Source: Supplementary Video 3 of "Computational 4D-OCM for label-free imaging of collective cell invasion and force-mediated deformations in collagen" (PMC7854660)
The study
The authors develop a label-free, time-lapse 3D imaging method based on optical coherence microscopy (near-infrared backscattered light) and use it to follow multicellular spheroids and the surrounding matrix in dense, scattering collagen I gels (6 mg/mL).

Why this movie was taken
It follows one spheroid made only of adipose stromal cells from subcutaneous fat of lean, wild-type mice, with imaging begun right after embedding. Each frame is an en face plane through the spheroid's centre (its 'equator'). Left: scattering signal alone, in grey, from both cells and collagen. Right: the same view with green over regions whose speckle fluctuates within a rapid burst of volumes, taken as live cells; fine or static cell parts may be missed. No dyes or beads are used. Numbered boxes 1 (red), 2 (yellow) and 3 (blue) are enlarged below each panel. Main panels span 750 × 750 µm; the bar is about 200 µm, judged from that width. Frames are 40 min apart over 48 h; clock in HH:MM.

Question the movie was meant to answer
How do the spheroid and the collagen around it look over two days, and what, if anything, changes in each boxed region?

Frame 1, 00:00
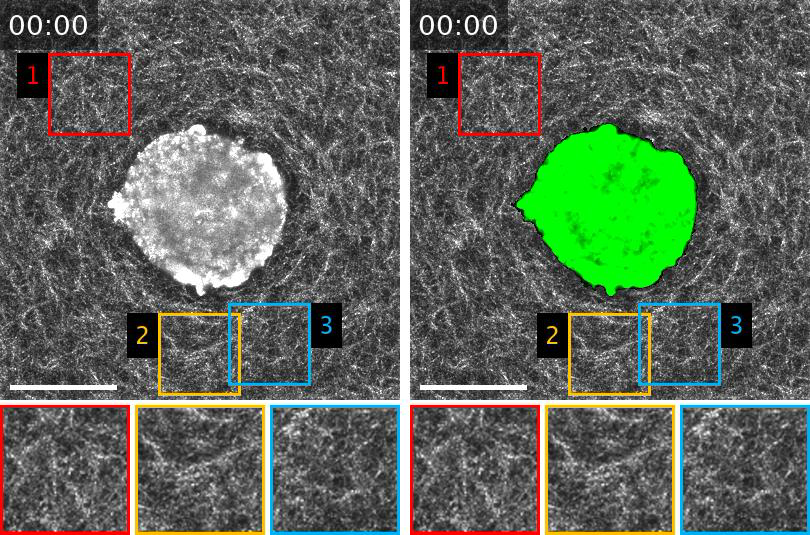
Adipose stromal cells, fibroblast-like progenitors from fat, have been packed into a ball roughly 300 µm across and embedded in dense collagen I. In the body such cells maintain and remodel matrix: they grip fibrils through integrins, pull on them with actomyosin, and can cut them with proteases. In other collagen gels they spread, contract the matrix and often migrate out. The movie tests whether, and in what order, these cells deform the gel and invade it, and whether the three boxed patches of matrix are altered by force, by arriving cells, or not at all.

For now the spheroid is compact and live cells appear confined to it. Motion-derived signal fills nearly the whole cross-section and none lies in the gel or boxes; the few weaker patches inside may hold quieter cells, and do not prove death. Small rounded knobs and one blunt point on the margin are probably loosely packed surface cells, not yet clear invasive protrusions. The collagen is a fine mesh, mostly without radial alignment. Close to the spheroid some fibrils curve around it, beside a thin dark gap, probably because the gel set around the ball. Box 2 already contains curved fibre strands, a baseline feature rather than a cell-made change; boxes 1 and 3 hold only mesh.

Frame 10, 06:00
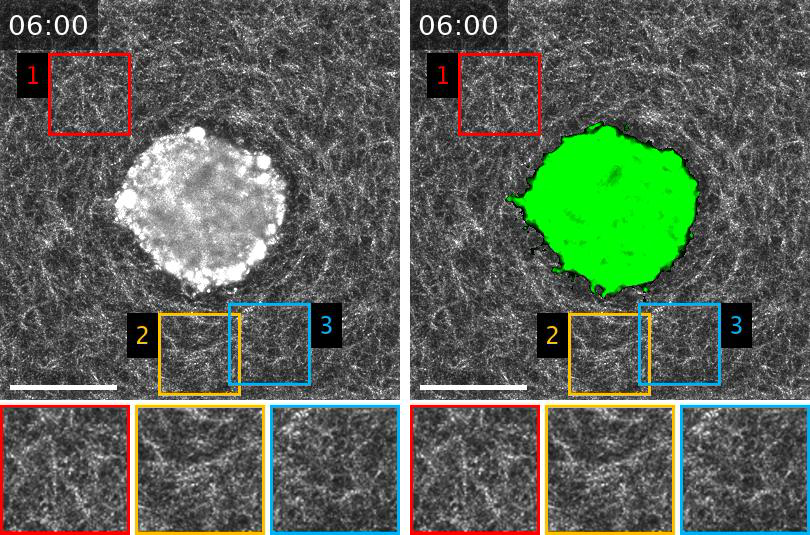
The stromal cells are reorganising the spheroid's surface and have begun to pull on the gel, though no cell body has moved into it. Collagen roughly 50–100 µm from the margin has shifted about 0.7 µm toward the spheroid, while collagen beyond 200 µm has not. A pull centred on the spheroid that fades with distance fits actomyosin contraction passed on through integrins, rather than drift or uniform gel shrinkage; fibroblast spheroids also pull inward straight after embedding (PMC13738475).

The spheroid keeps its diameter, while its bright, fairly continuous rim gradually breaks up into separate round bodies. These are probably surface cells or small clusters rounding up as neighbours rearrange; blebbing or shed dying cells would look similar. The blunt point noted earlier has drawn into one such body, and a thin motion-positive spike now extends beyond it. Short spikes and specks also roughen the lower margin, probably early actin-driven protrusions testing the collagen for grip.

Inside, the weak-motion patches shrink and shift, which favours quiet cells over fixed dead regions. Fibres in the boxes move by less than half a micrometre, including the curved strands in box 2.

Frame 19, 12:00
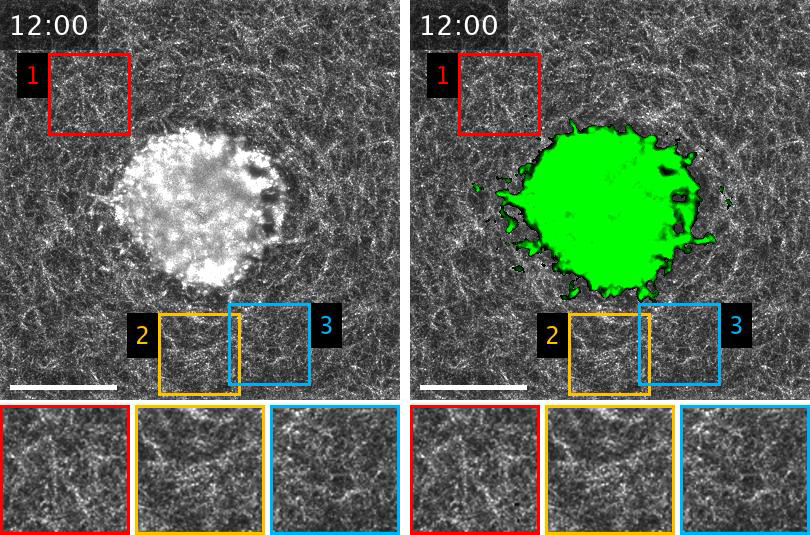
The stromal cells have moved from probing to extending into the collagen, though no cell body has clearly left the spheroid. The early spike lengthens by about 09:20 into a thin, straight process. By 12:00 motion-positive processes ring most of the margin, the longest reaching several tens of micrometres. These are probably actin-driven protrusions gripping fibrils through integrins; isolated live specks beyond them may be process segments crossing this plane rather than migrated cells. The inward pull grows with them: collagen 50–100 µm from the margin has now moved about 1.3 µm toward the spheroid, and collagen some 150 µm out about 0.5 µm.

Most of the large rounded bodies disappear into a finer, rougher edge, so they were probably surface cells that spread out, making wholesale shedding of dying cells less likely.

From about 08:00–10:00, dark, motion-negative gaps open just inside one flank and enlarge, leaving a live strip outside. Cells there are probably losing contact with the core as outward pull competes with core contraction; fluid pockets or local cell loss remain possible. The boxed fibres shift by less than a micrometre and keep their pattern, so traction has not visibly reorganised those patches.

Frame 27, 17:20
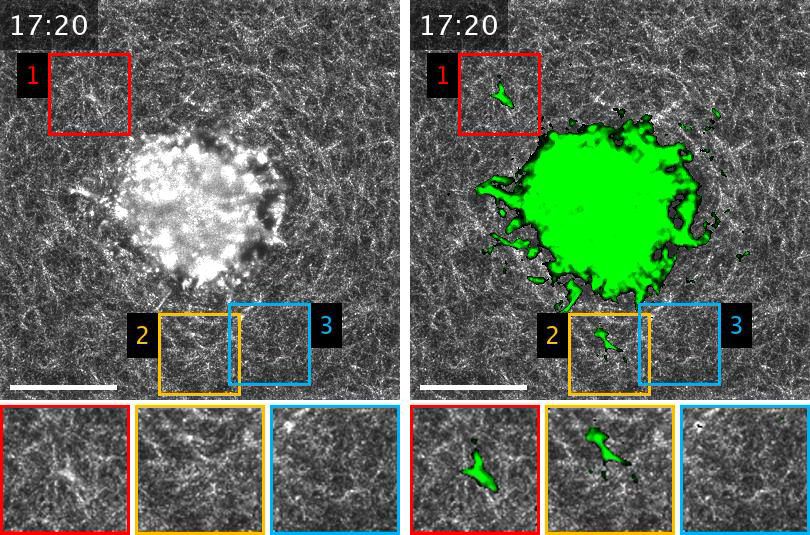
Individual stromal cells now occupy the collagen beyond the spheroid, while other cells keep extending from its margin. Boxes 1 and 2 both gain faint live specks from 13:20. Box 1's becomes a spindle-like, branched body by 16:40; box 2's fragments join into an elongated, forked body. They lie about 140 µm (box 1) and 75 µm (box 2) from the original margin with no connecting track in this plane, so they probably crawled in from above or below. Stray cells already in the gel and now spreading remain possible.

The brightening in box 1 mostly coincides with the live cell. The fine fibres running from it toward the spheroid were there before it arrived, so it may have settled along or gripped existing fibrils, but it has not clearly gathered new ones. Box 2's curved strands become less distinct, perhaps through local traction or remodelling. Box 3 gains a bright patch at its spheroid-facing corner but no clear cell body.

At the spheroid, processes lengthen and branch, and nearby collagen has been drawn in by about 2 µm. Dark gaps widen along the earlier flank and appear near the upper margin, strengthening the case that outer cells are separating from the core.

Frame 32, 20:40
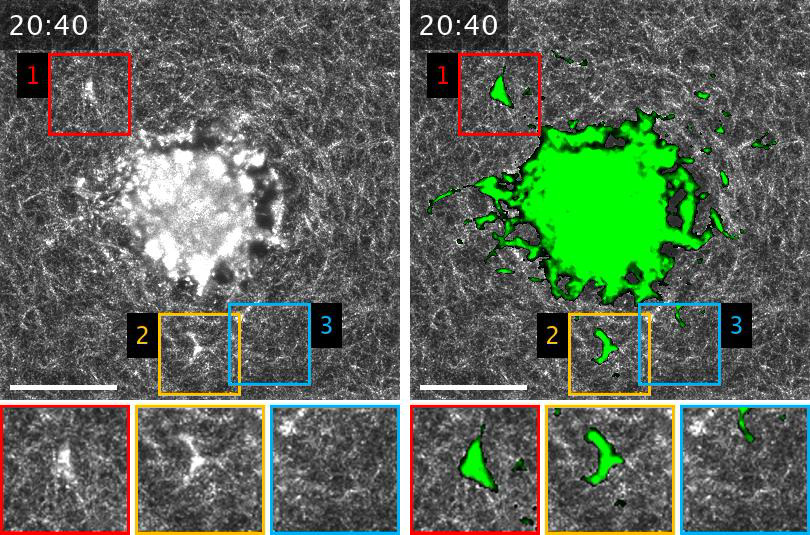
The stromal cells outside the spheroid are now spreading and anchoring rather than travelling fast. The box 1 cell shifts only about 10 µm in over three hours while it broadens into a triangle and sends out a thin process away from the spheroid. The box 2 cell changes from a forked spindle into a three-armed body by 20:00. Such shapes suit fibroblast-like cells balancing pulls from several adhesions. The bright centre in each box overlaps the live signal, so it is mainly the cell itself; the faint fibres running from the box 1 cell may be carrying its pull, but they pre-date it.

Box 3 gains flickering live specks at its spheroid-facing edge from 18:00, then a thin strand by 20:40, probably a process reaching in. The bright patch at its corner keeps growing and shows intermittent motion, perhaps collagen being gathered or part of another cell entering this plane.

At the spheroid, a dark slit opens beneath the upper rim. The flank gap widens while its outer strip stays nearly fixed, favouring core compaction behind anchored outer cells. Processes lengthen, and live segments multiply beyond that flank.

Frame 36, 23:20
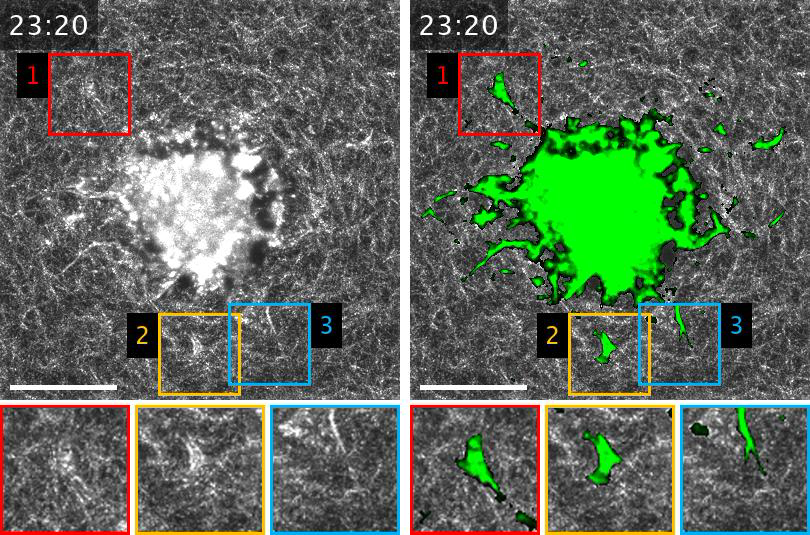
The stromal cells are now extending long processes on several sides of the spheroid, while the cells already in the gel reshape almost in place. In box 3, the thin live strand shortens slightly, then lengthens to roughly 80 µm inside the box with a finely forked tip. It is also visible by scattering, supporting a cell process gripping collagen rather than a fibre tugged inward. On the gapped flank, a separate live segment joins a process from the spheroid, so at least some isolated segments were processes crossing this plane.

The box 1 cell loses its outward process by 21:20, then points an elongated tail, continued by broken live signal, toward the spheroid. Fine lines there may be cell extension or collagen under tension. The box 2 cell alternates between crescent and multi-armed shapes, consistent with adhesion turnover without net travel.

Around the core, dark gaps multiply beneath the upper rim and along the lower margin while outer cells hold position, extending the separation seen earlier.

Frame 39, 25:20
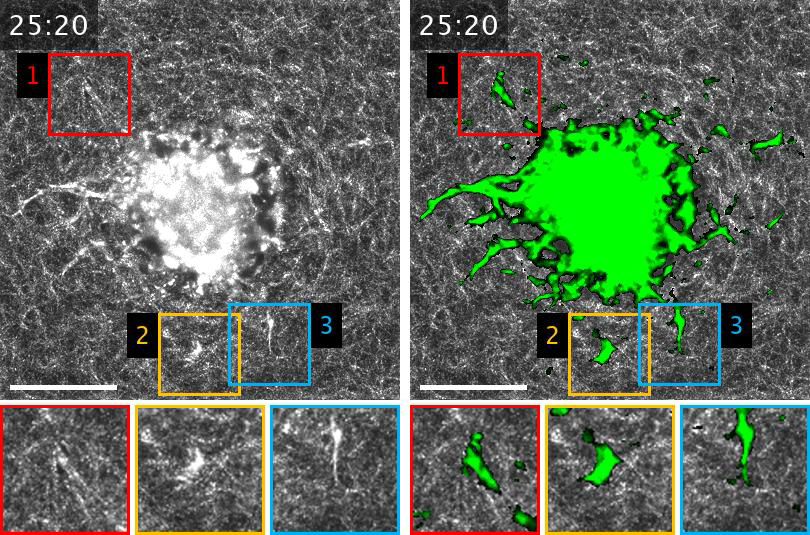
The stromal cells are consolidating long connections into the collagen. Opposite the gapped flank, live segments join by 24:40 into a continuous, scattering-bright process reaching almost 200 µm from the spheroid. Its far end barely advances, so this is probably a process thickening or shifting into this plane, or contact with another cell, rather than rapid outgrowth.

In box 3, the forked tip branches, then resolves by 25:20 into a tapered strand about 90 µm long with a bright swelling near its base. That suggests a cell body entering behind its process, though a local thickening is possible.

The box 1 cell narrows and its live tail shortens, yet fine straight lines toward the spheroid persist without motion signal. This favours tensioned collagen over cell extension, though static processes can be missed. The box 2 cell reshapes in place.

Gaps beneath the upper rim and along the gapped flank partly fill while one opens on the opposite lower side, so the separation I described is dynamic, not steadily progressive.

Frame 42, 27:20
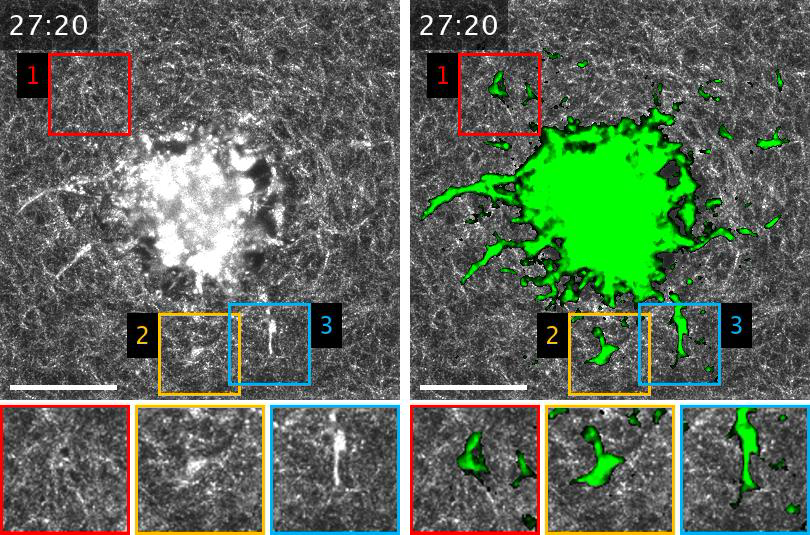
The stromal cells are cycling between gripping and releasing the collagen. In box 1, the fine lines pointing toward the spheroid persist through 26:00, then fade by 26:40 as the cell loses its spheroid-facing tail and shrinks to a compact body. That timing fits fibres relaxing once adhesions let go. However, it weakens my preference for tensioned collagen over cell extension, since a retracting process, or one leaving this plane, would look much the same.

In box 3, the strand shortens and blunts at 26:00, then returns thicker by 26:40 and reaches nearly 100 µm by 27:20, ending beside a short bright crosswise fibre it may be gripping. The thickening near its base strengthens the case for a cell body entering. The box 2 cell joins a nearby live speck through a knobbed arm toward the spheroid, without travelling.

Gaps reopen beneath the upper rim and along the gapped flank, probably reflecting renewed pull between core and anchored outer cells.

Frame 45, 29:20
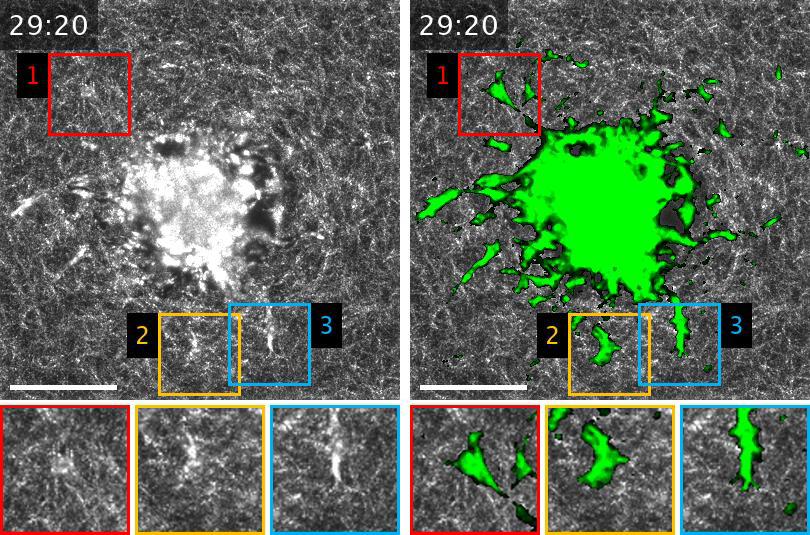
Some stromal cells are thinning their links to the spheroid while staying anchored in the collagen. Opposite the gapped flank, the lower process loses its connection by 28:40, leaving a live spindle. The long upper one narrows to a faint live neck by 29:20, between a bright outer rod and a stump, without clearly separating. Their far ends barely advance, so the trailing parts are probably thinning or retracting behind gripped fronts. That could be a step towards single-cell escape, but a link slipping partly out of plane would look the same.

In box 1, the spheroid-facing tail and fine lines return together at 28:00, fade at 28:40, then reappear as the cell becomes triangular. This repeated pairing fits pulling and release, but cannot distinguish strained collagen from cell extension. The box 2 cell absorbs its knobbed arm into a thick crescent in place. In box 3, the process retracts slightly with a briefly forked tip, while its basal swelling becomes diffuse, weakening my case for an entering cell body.

On the gapped flank, the upper gap shrinks while the lower one widens, so separation remains local and reversible.

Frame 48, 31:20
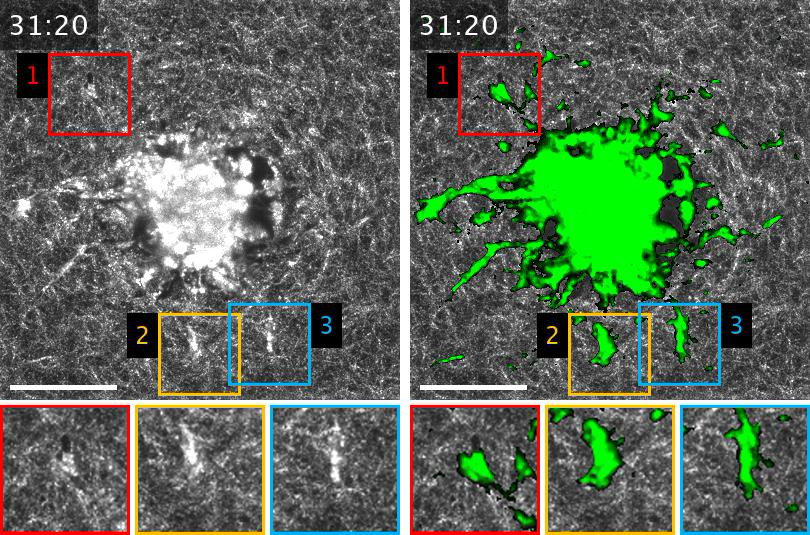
The stromal cells are restoring long links and compacting the core, while the first clear hole appears in the matrix. Opposite the gapped flank, the upper process's thin neck thickens from 30:00, and by 30:40 the lower spindle is linked back toward the spheroid while its outer tip reaches some 25 µm farther, to about 200 µm from the original margin. The links probably reform or shift through this plane, and the lower process is still growing outward.

In box 1, the cell withdraws its outward arm by 30:40, exposing a dark, motion-negative void roughly 10 by 20 µm that persists at 31:20. Its match to the arm's former site suggests that the cell left a channel, by cutting collagen with proteases or pushing it aside; a quiet, low-scattering cell part could look similar.

Box 2 stays anchored, its scattering now drawn into a strand with lines fanning from it, possibly pulled fibres. Box 3's process briefly sprouts a side branch, then becomes beaded and loses its visible link to the spheroid.

Gaps widen along the earlier flank, where bright rounded cells edge the core, and another enlarges on the opposite side, consistent with renewed core contraction.

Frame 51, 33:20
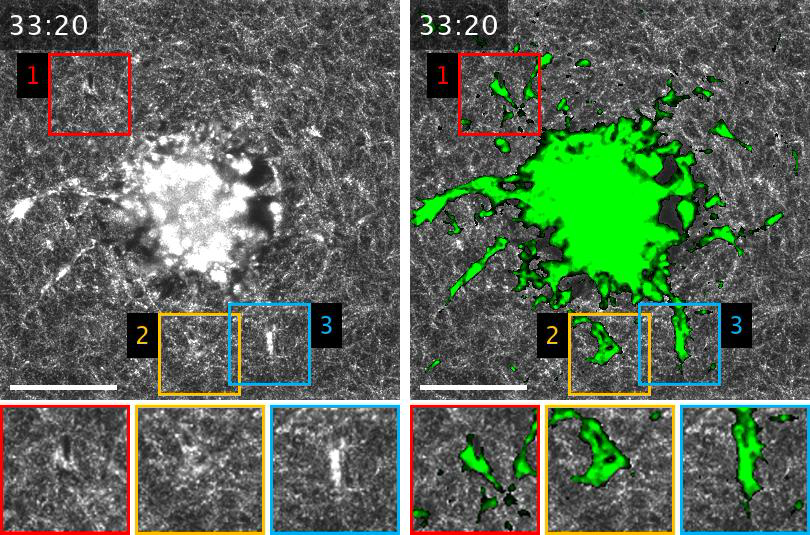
The stromal cells keep re-gripping and releasing while the matrix hole they exposed stays open. In box 1 the cell is compact at 32:00, then stretches back toward the void by 32:40 and alongside it by 33:20. The void survives for two hours as a narrow slot edged by bright material, strengthening the case for a lasting channel that the cell may be re-entering. A second live body beside it lengthens.

In box 2, the scattering strand and its fanning lines fade by 32:40, although the live cell remains, thins and links to its neighbour. The strand was therefore probably tensioned fibre that relaxed or a cell part that left this plane, not a permanent matrix change. Box 3's process rejoins the spheroid by 32:00, then its scattering condenses into a rod about 50 µm long, again suggesting a cell body within it.

Opposite the gapped flank, the lower process separates again at 33:20, while the upper one stays linked and broadens distally. The flank gap persists, but the upper-rim gap mostly fills.

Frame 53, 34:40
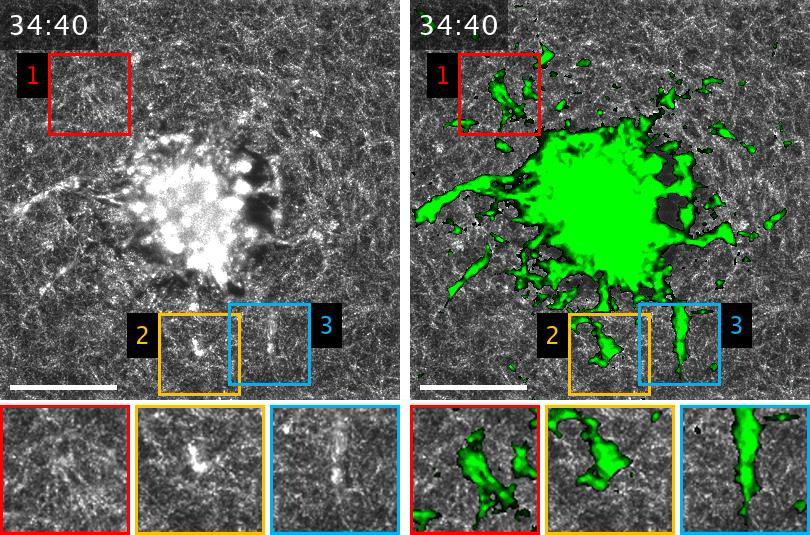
The stromal cells are extending new links into the collagen while the matrix void in box 1 disappears. The box 1 cell broadens over the slot at 34:00 and stretches toward the spheroid, joining nearby live fragments by 34:40 as faint lines fan out again beside it. The cell has probably re-occupied the space, though fibres springing back or a slight focal shift would also hide it, so I should not call the channel lasting.

Below the gapped flank, a process joins a live segment at 34:00 and persists with a triangular end, probably an adhesion-rich front. Another process lengthens from the lower margin toward box 2. There, a compact bright strand returns within the anchored live cell, which favours a cell part over a tensioned fibre.

Box 3's process regains its tapered tip, but its scattering rod thins into a beaded strand, weakening the case for a settled cell body. The flank gaps persist.

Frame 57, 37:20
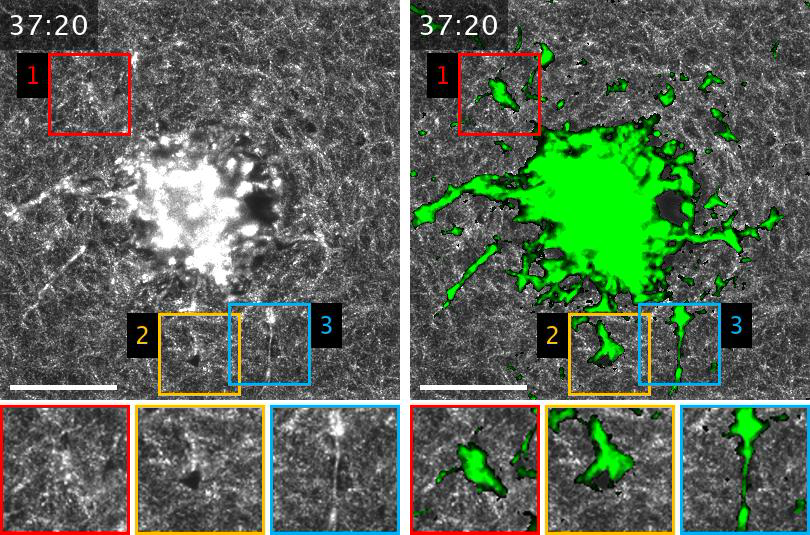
A second stromal cell has now exposed a hole in the collagen. In box 2 the compact bright strand disappears by 35:20 as a dark spot opens in the cell's edge facing away from the spheroid. The spot becomes a clear, motion-negative void by 36:00 and persists at 37:20, roughly 20 µm across, in the crook between the cell's arms and where a live arm lay at 34:40. Like the earlier box 1 void, it appears where the cell withdraws, so these cells probably cut collagen or push it aside. A fluid pocket, or a quiet cell part with little scattering, remains possible.

In box 3, the process extends by 36:00 to span the box, about 150 µm, as a taut thin line, while its thick portion shifts toward the spheroid and becomes triangular. A cell body drawing back behind an anchored tip would fit; steady entry does not.

The box 1 cell drops most of its arms and becomes compact, with no void reopening. The detached spindle opposite the gapped flank narrows into a straight rod, and the upper flank gap largely fills by 37:20.

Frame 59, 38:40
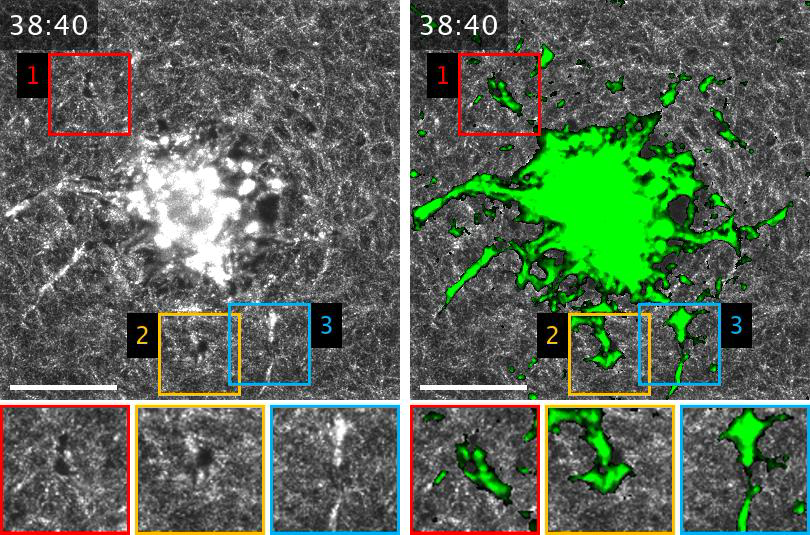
The stromal cells are renewing their links to the spheroid, and the dark voids now look less like fixed holes in the collagen. In box 2 the void is largely covered by live signal at 38:00; by 38:40 a crescent of the cell occupies its old site, while a dark spot lies about 25 µm nearer the spheroid, beside the narrowed cell neck. In box 1 a dark, two-lobed spot appears where the thinning cell itself shows motion-negative gaps. I should therefore soften my channel reading: low-scattering cell interior, perhaps a nucleus or vacuole, fits as well as space opened by protease cutting or pushing.

The box 2 cell joins live material on its spheroid-facing side, and the spindle opposite the gapped flank extends back toward the margin. In box 3, the thick portion lengthens, then becomes diamond-shaped with a side branch as the middle of the process breaks, leaving a live, scattering tip, probably still anchored. On the gapped flank, live signal encroaches on the hole, though it remains dark.

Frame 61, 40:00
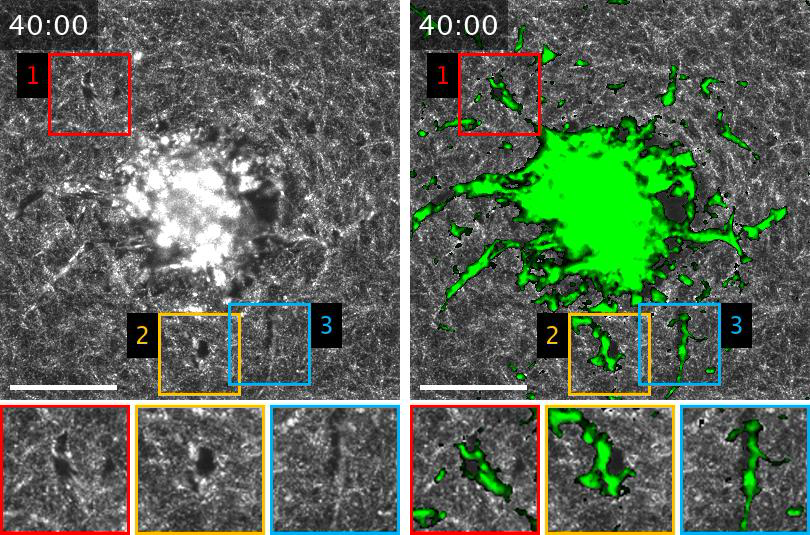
The stromal cells thin and re-link in the collagen while dark spaces spread beside and along them. In box 3 the diamond-shaped portion narrows by 39:20, and by 40:00 a slender, beaded live process again reaches the anchored tip. Its bright scattering fades, and by 40:00 a narrow dark track lies along the live strand. This could be a matrix channel opened by proteolysis or pushing and still occupied by the process, or simply low-scattering cytoplasm. The long process opposite the gapped flank changes similarly: its outer part turns from bright to dark and its live link is broken by 40:00, so a slight focal shift could contribute.

In box 2 the dark spot enlarges by 39:20, then persists as a motion-negative void roughly 20 by 30 µm, with the thinned cell curved around one side. Box 1's elongated void also persists against its cell. Such persistence restores some weight to the matrix-space reading, though quiet cell interior remains possible.

The lower spindle is rejoined to the spheroid, and the flank hole widens, consistent with continued pull between core and outer cells.

